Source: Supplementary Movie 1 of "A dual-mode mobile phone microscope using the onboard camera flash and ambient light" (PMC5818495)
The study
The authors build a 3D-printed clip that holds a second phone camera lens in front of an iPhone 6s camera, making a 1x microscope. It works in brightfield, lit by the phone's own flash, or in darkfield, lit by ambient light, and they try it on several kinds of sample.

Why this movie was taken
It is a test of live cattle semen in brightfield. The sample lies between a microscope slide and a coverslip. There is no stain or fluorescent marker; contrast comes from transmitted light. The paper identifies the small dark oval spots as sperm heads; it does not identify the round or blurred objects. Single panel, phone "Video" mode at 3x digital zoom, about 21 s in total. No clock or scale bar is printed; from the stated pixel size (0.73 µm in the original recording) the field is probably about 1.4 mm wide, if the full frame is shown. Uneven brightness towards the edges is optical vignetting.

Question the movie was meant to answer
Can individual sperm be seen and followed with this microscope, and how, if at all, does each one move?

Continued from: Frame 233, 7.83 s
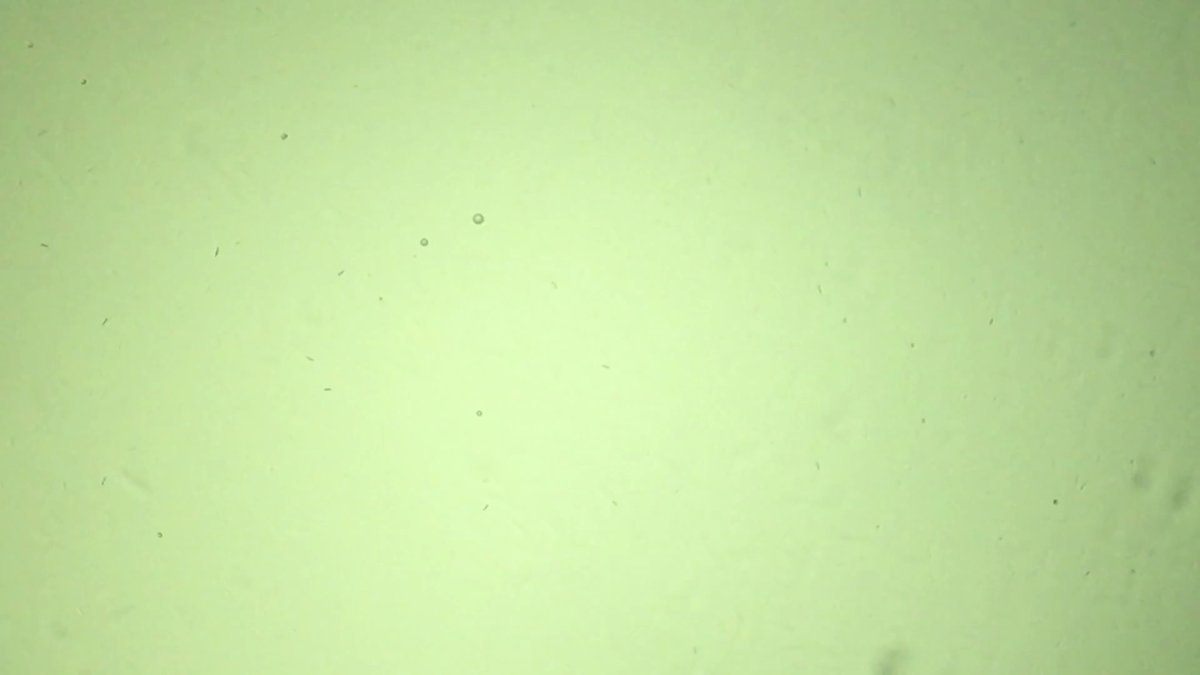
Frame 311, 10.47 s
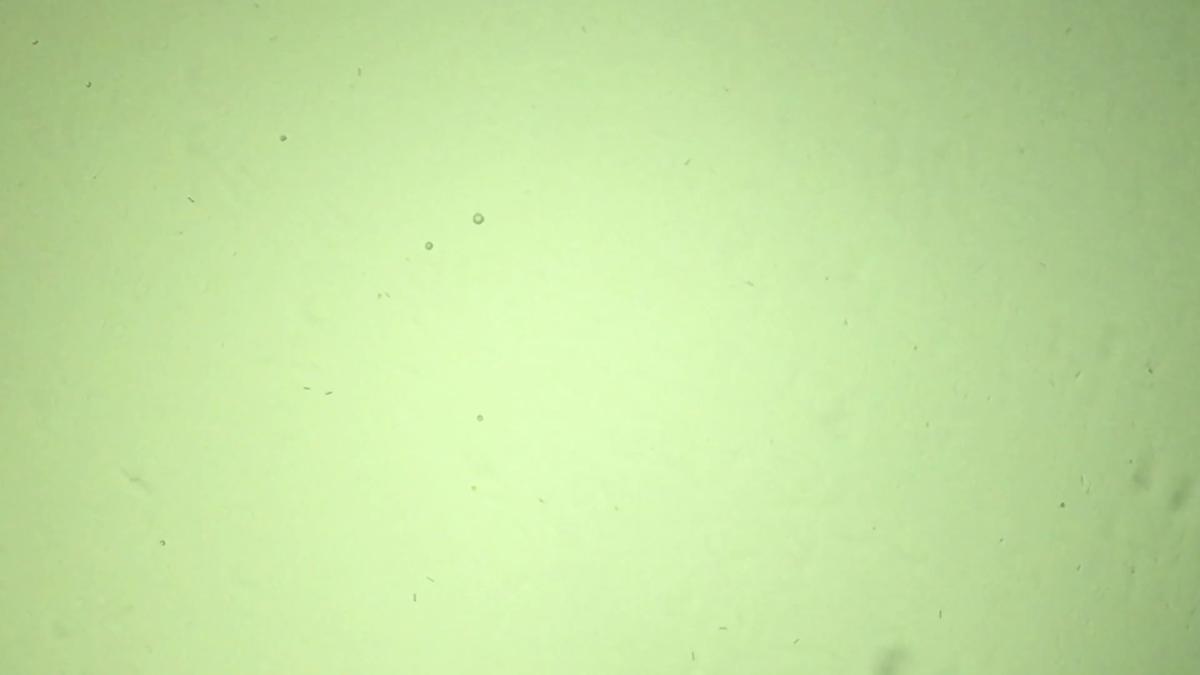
Rolling sperm cross the layer throughout this longer interval, most of them heading the same general way. More than a dozen can be followed by their flashes, for example cells on the right side and right of centre that cover 75–90 µm in about 2 s at 40 µm/s. Each moves along its own long axis, ten or more times faster than the lingering objects creep in a similar direction, so flow alone does not carry them. What orients them is unclear; flow, how the sample was loaded or the nearby glass are possible. Steadily dark cells instead curve: right of centre one turns through about 100°, and near the lower right edge another bends gently over some 50 µm.

Among held cells, a slanted head on the right side shows clearly from about 8.3 s and keeps its place and tilt through 10.47 s, so a swimmer may have been caught at the glass; rolling or sinking into focus could also expose it. A thin head higher up is gone by 9.15 s. Another is dark from 8.5 s, pales, darkens again in place, and disappears shortly after 10.03 s, as a held, rocking cell would.

The dark head near the right edge turns while creeping about 20 µm over 2.6 s. Many lingering objects shift 3–11 µm, mostly in one direction, so drift looks partly shared; the ringed body stays, probably stuck.

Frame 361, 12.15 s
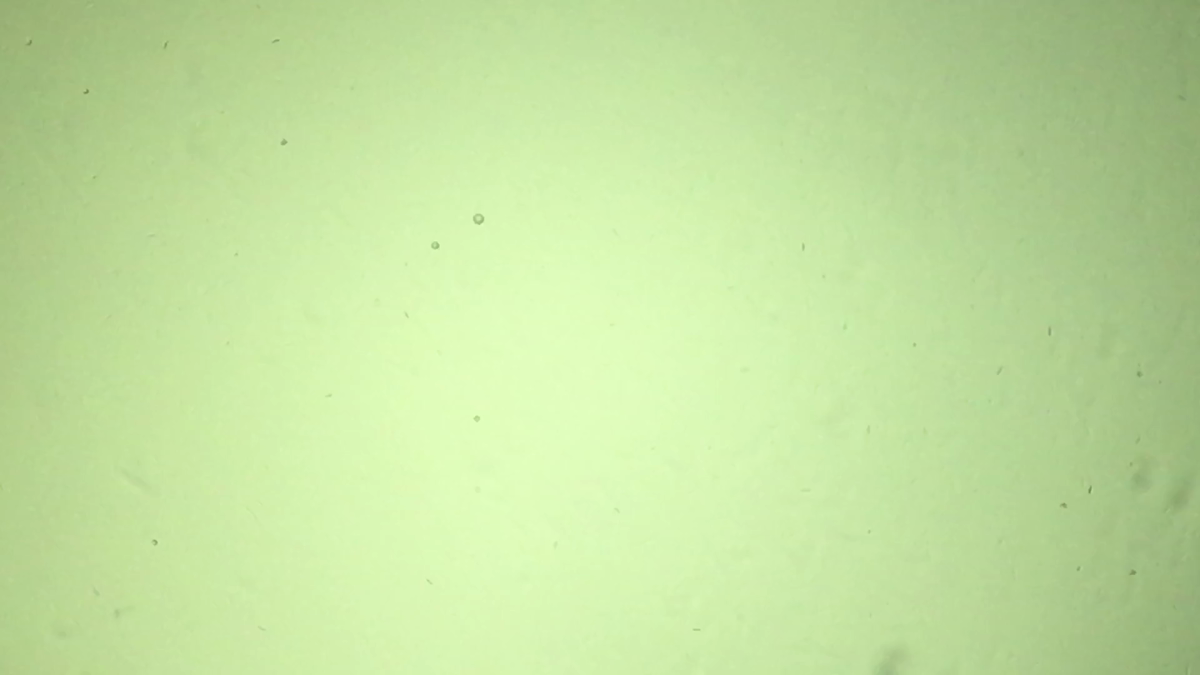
A vigorous sperm swims across the lower left while at least one held cell leaves view. The swimmer's head flickers, darkening about every 0.3 s but staying visible between, and covers about 73 µm in 1.4 s along a nearly straight course, close to 50 µm/s. Quick, regular rolling with steady thrust explains both the flicker and the straight path. Near the upper edge, a slower-rolling cell advances about 62 µm in four flashes at 39 µm/s, and right of and below centre a steadily dark head completes a gentle arc.

Near the right edge, the slanted head that had stayed put since about 8.3 s keeps its place and tilt until 11.04 s and is gone by 11.31 s. A live cell may have beaten free of the glass, but its departure is not traceable, so rolling or sinking from focus remains possible.

The dark head beside it changes from elongated to more compact while moving about 15 µm between 10.74 and 11.58 s, then nearly stops. Lingering spots further left barely move, so brief, weak beating or a neighbour's wake is likelier than a passing flow. Other heads, including two low in the left half, keep their places, as stuck or dead cells would. The small round body next to the ringed one creeps about 7 µm opposite to several lingering objects, so drift is uneven.

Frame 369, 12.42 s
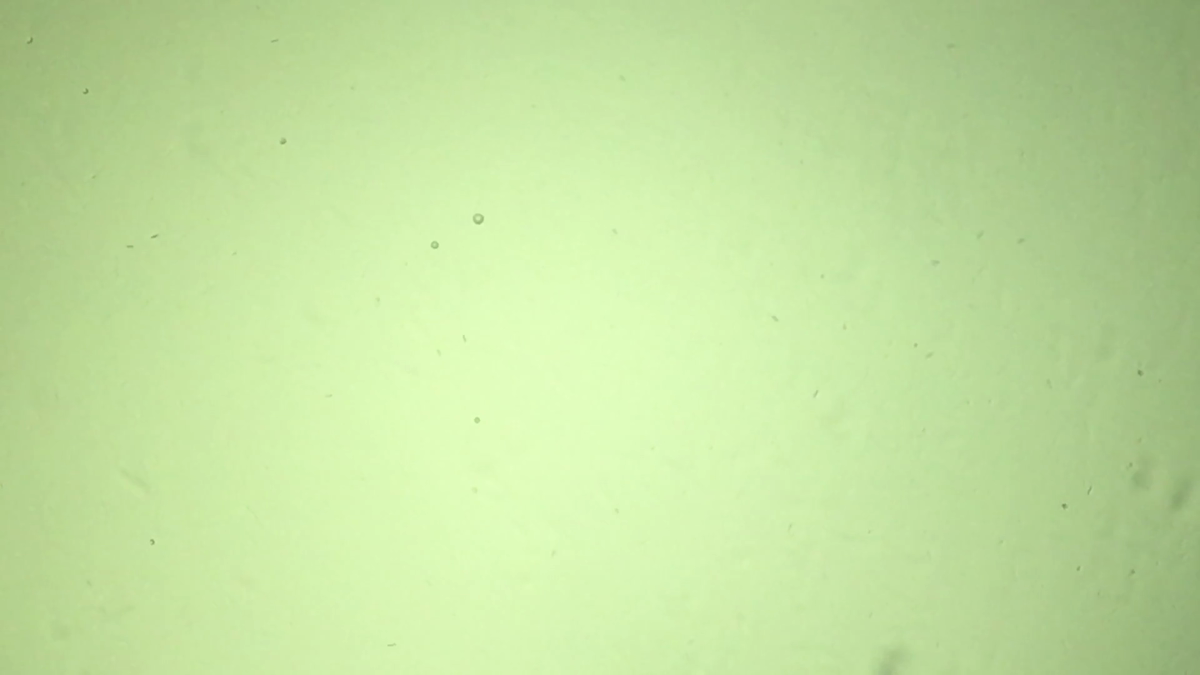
One sperm can be followed even across this short interval: the vigorous cell at lower left advances a further 13 µm or so in 0.27 s, still close to 50 µm/s. Most other swimmers show at most one flash, because rolling heads darken only about every half second. Several sharp heads on the right side, thin and near-vertical or slanted, are gone by 12.26 s, and others appear elsewhere, as cells at different points in their roll would do. This turnover therefore reports rolling more than speed.

Four heads, at left, below the ringed body, right of centre and far right, first show at about 12.26 s and are still within a few micrometres of those places around 12.42 s. They may be paused or held cells that turned into view, or slow ones whose roll keeps them edge-on for longer. Holds of about 0.2 s are therefore weak evidence of capture.

Near the right edge, a slanted head stays in place at the same tilt while paling from dark at 12.26 s to faint by 12.39 s, probably as a held cell rocks or shifts in depth. The ringed body and the small round bodies hardly move, so local flow cannot account for the turnover.

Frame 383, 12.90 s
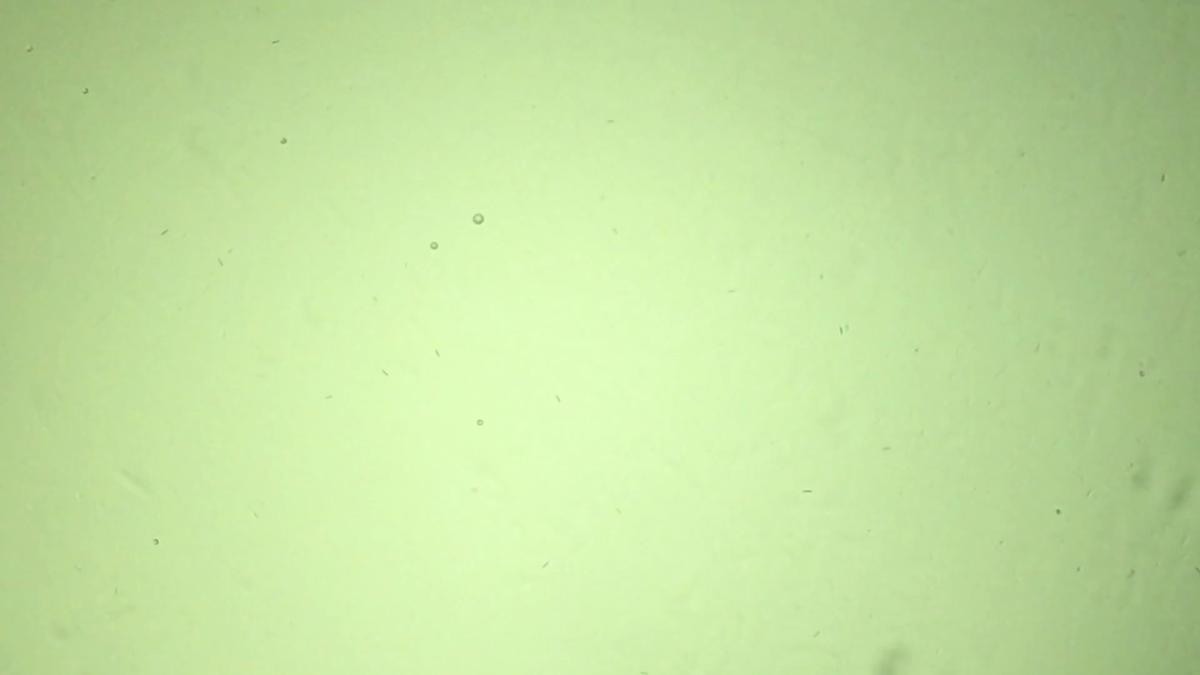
Three sperm with visible heads propel themselves at different speeds. At left, a slanted head can be followed throughout, advancing about 12 µm along its own axis in 0.48 s, roughly 26 µm/s. At lower left, the vigorous cell keeps going for another 20 µm at about 44 µm/s on its nearly straight course. Below and right of centre, a third moves about 16 µm at 35 µm/s while turning. The spread suggests that flagella differ in beat strength, or cells in their distance from the glass, even within one drop. The left cell pales as it goes, which fits slight rolling or leaving focus.

Two lingering dark spots also shift about 10 µm: one near the upper left corner moves steadily, and one at lower right moves mostly after 12.59 s. Neighbours some 70–85 µm away stay put, so a broad flow is unlikely. Weak beating or a local wake could move them.

A faint head below the small round body fades, then becomes sharper without leaving its place, as expected of a held cell turning its flattened head. Right of centre, a second head repeatedly appears and disappears beside a persistent one, probably by rolling. Other rolling cells flash once or twice, the pairs lying along the heads' own axes.

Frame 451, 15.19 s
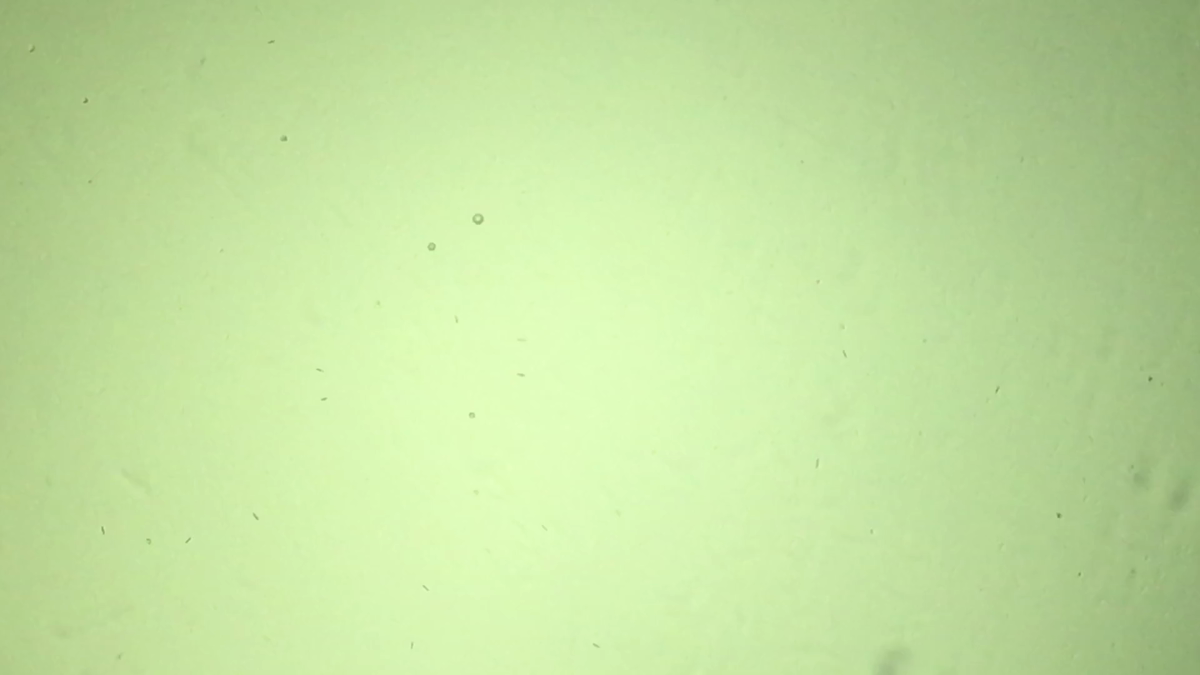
Rolling and curving sperm can both be followed here, and their headings are more mixed than before. At left, the slow steadily visible cell bends through well over 90° by 14.45 s, on a radius of about 25 µm. Close by, a flashing cell runs almost straight for some 62 µm at 31 µm/s, and left of centre another does so at 32 µm/s, which is what rolling should achieve by averaging out a one-sided beat. The lower-left swimmer covers about 60 µm more before fading, while a second cell there heads the opposite way.

Toward the lower left, a faint slanted head is dark at 15.19 s in the same place and at the same tilt, as a tethered cell turning its flattened head would look, though a change of depth could do this too. Left of centre, a head first shows at about 13.6 s, goes faint, and is dark within a few micrometres of that spot from 14.25 through 15.19 s, about 30 µm from another long-lingering head; it is probably held at the glass.

The lower small round body, probably a passive marker, drifts about 13 µm, mostly before 13.67 s; meanwhile a dark head near the right edge creeps the opposite way. The spot near the upper left corner shifts mainly between 14.05 and 14.42 s while its neighbour barely moves, so weak beating or a passing wake fits better than shared flow.

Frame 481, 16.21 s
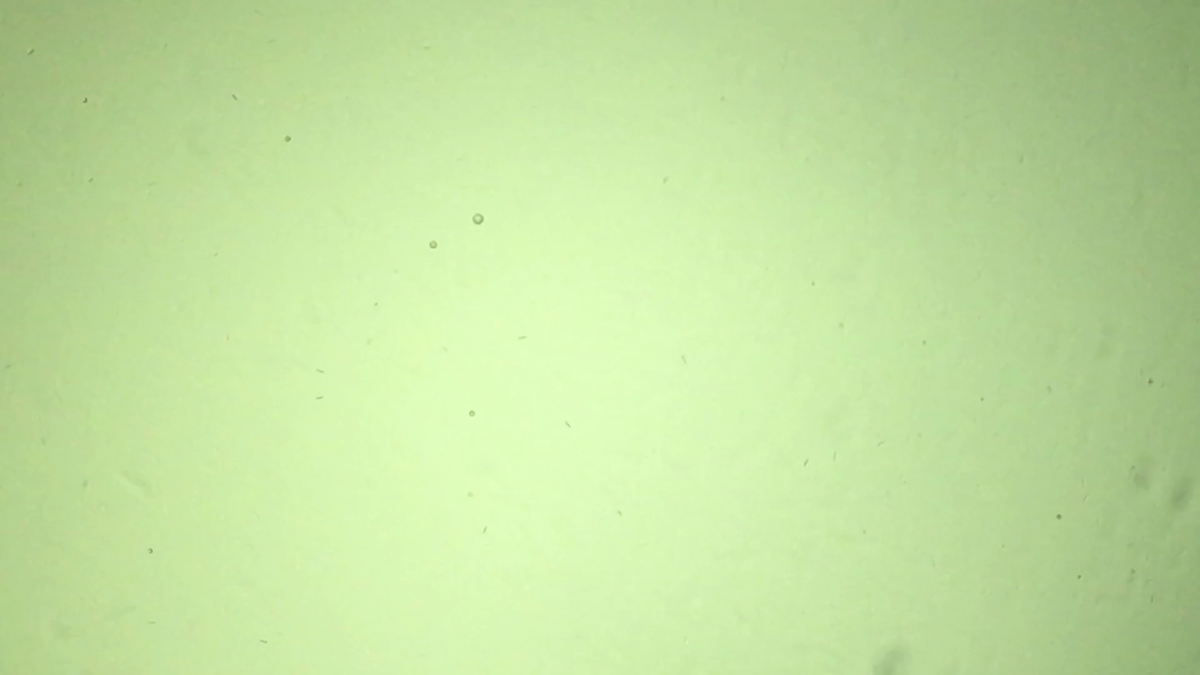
Several cells stay held while rolling sperm pass between them. On the right, a near-vertical head flashes at 15.26, 15.53 and 15.94 s, each time further along its axis, at roughly 32–36 µm/s; it is almost invisible between flashes, as a rolling flat head should be. At the left edge another cell advances about 31 µm at 43 µm/s, and below centre several more flash onward at 20–35 µm/s.

Left of centre, the head that showed by 13.6 s still lies beside its long-lingering neighbour at 16.21 s. A stay of about 2.6 s, with its tilt hardly changing, makes attachment to the glass likely. Two faint heads near and below centre darken without changing place, as held cells turning their flattened heads would. Toward the lower left, the slanted head described last time stays put and pales at about 15.70 s, but a faint trace remains at the same place and tilt, so it has more likely turned its face to the light than broken free.

A dark spot low at left creeps about 13 µm while the round bodies move at most about 3 µm, so weak beating or a local current fits better than shared drift.

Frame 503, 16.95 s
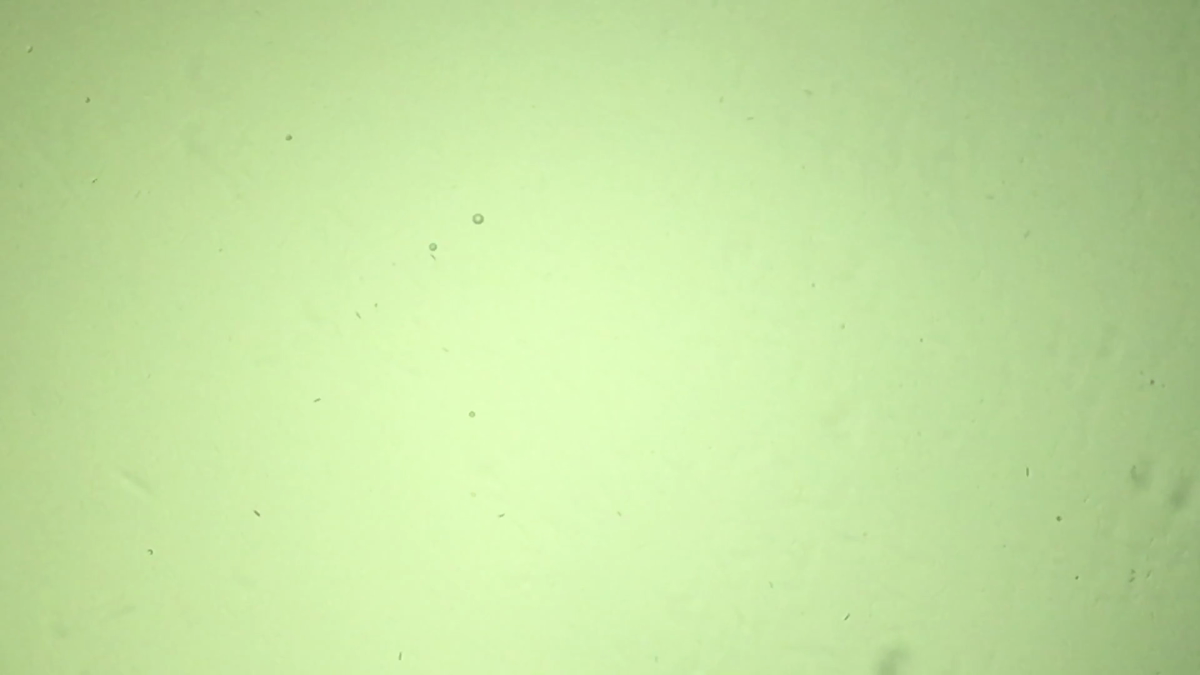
One sperm right of centre can be followed along a tight curve, a good example of swimming without rolling. From 16.21 to 16.58 s its head advances in even steps, about 20 µm in all, while turning from a shallow slant to nearly upright on a radius of about 20 µm. It moves at about 50 µm/s, among the faster cells seen here. Its head stays visible through the turn instead of flashing, so a lopsided flagellar beat near the glass probably bends the path with no rolling to cancel it, as is known for bovine sperm (PMC8387022). Nearby spots barely shift, so flow is unlikely. The cell leaves view by 16.71 s, probably by rolling or changing depth.

Left of and below centre, another steadily visible head covers about 25 µm on a broader arc, and a cell at the left edge moves on at about 46 µm/s.

Of the pair left of centre, the upper head is gone by 16.34 s, while the lower one stays and ends tilted the other way, as a live cell pivoting at an attachment would look. The slanted head below centre pales in place, again consistent with a held cell turning.

A head newly shows beside the small round body, but its approach is not seen.

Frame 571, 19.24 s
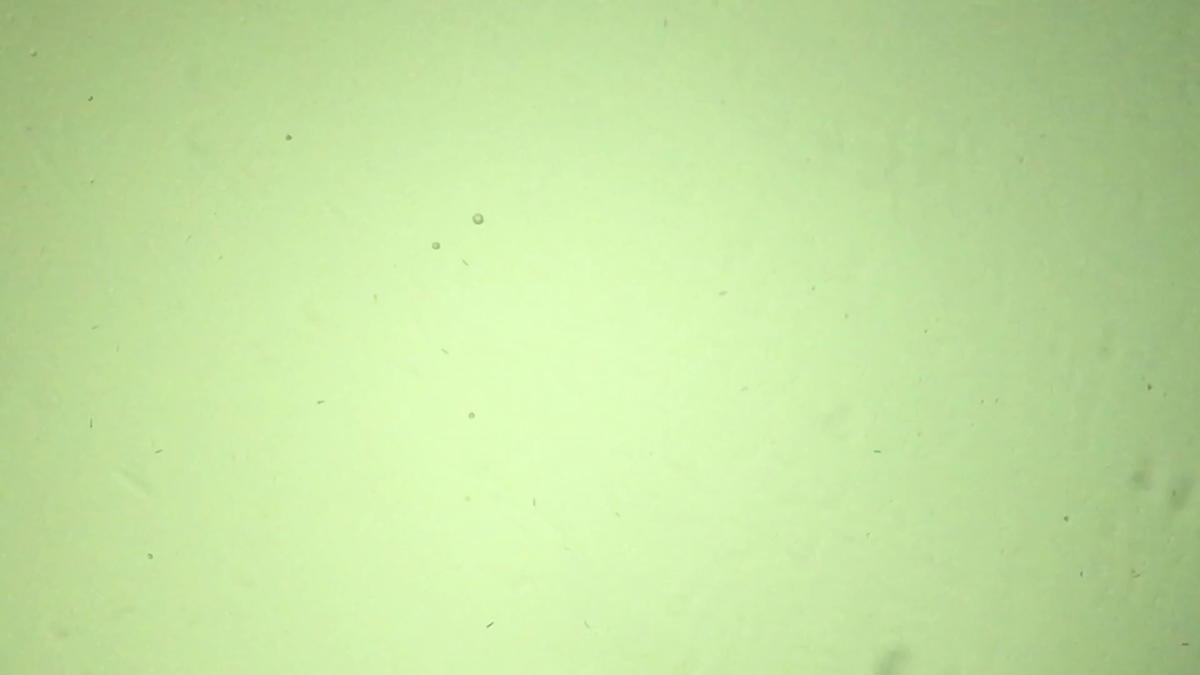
Held sperm keep working in place while free swimmers pass, some rolling and some curving. At the left edge, one of the strongest cells covers about 60 µm between 16.95 and 18.2 s at close to 50 µm/s and keeps flashing along the same course to about 19 s. On the right, a flashing cell runs some 76 µm at 35 µm/s, while right of centre a steadily dark head turns through about 100° on a radius near 25 µm. Rolling cells going opposite ways at similar speeds show that no common current carries them.

On the right side, two lingering spots about 90 µm apart each creep roughly 12 µm in a similar direction but at different times: one moves mostly between 17.73 and 18.10 s and then stops, while the other stays put until about 18.47 s. The dark spot near the right edge shifts about 7 µm the opposite way, also around 18 s. Weak beating or wakes from passing swimmers would produce such local bursts.

Higher on the right, a faint head is visible until 17.32 s, is lost, then returns in almost the same place at 18.47–18.87 s. Near the right edge, a head beside a long-held neighbour also shows, vanishes, darkens and pales within a few micrometres. Both fit live, held cells turning their flattened heads, though depth changes remain possible.

The head beside the small round body is gone by 17.73 s, its exit untraced.

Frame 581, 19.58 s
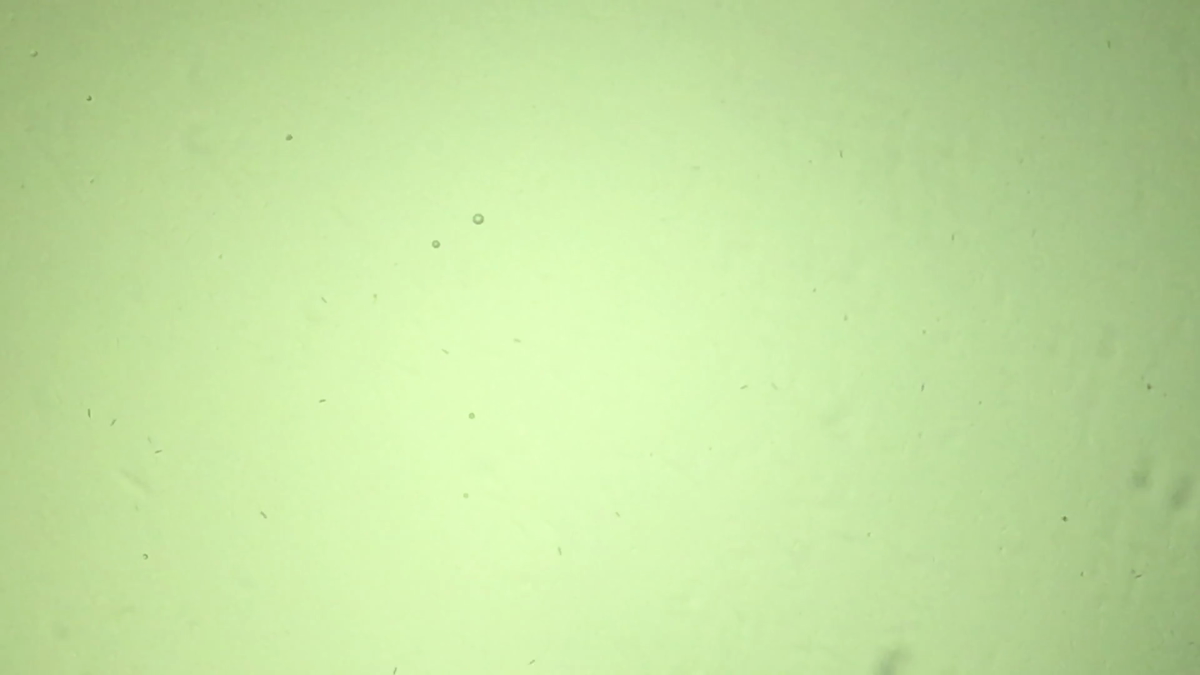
Free swimmers show little net travel in this short interval, because a rolling head is usually dark only about twice a second, and a third of a second rarely catches two flashes. The head below the ringed body illustrates this. It is dark at 19.24 s and gone within 0.07 s, too soon to have raced away; at 19.51 s a head flashes about 7 µm from that spot and more upright. If it is the same cell, it moved at some 26 µm/s while turning, like other modest swimmers here, and was simply pale in between. Lost heads therefore often mean rolling or a change of depth rather than high speed.

Toward the lower left, a slanted head shows at 19.31 s, is lost at 19.41 s, then returns at the same place and tilt through 19.58 s. A held, live cell turning its flattened head would do this.

The dark spot low at left stays put until 19.41 s, then shifts about 5 µm by 19.58 s. The lingering head nearest it, about 120 µm away, does not move, so weak beating or a local wake fits better than broad flow. At lower right, one steadily visible head edges about 6 µm onward.

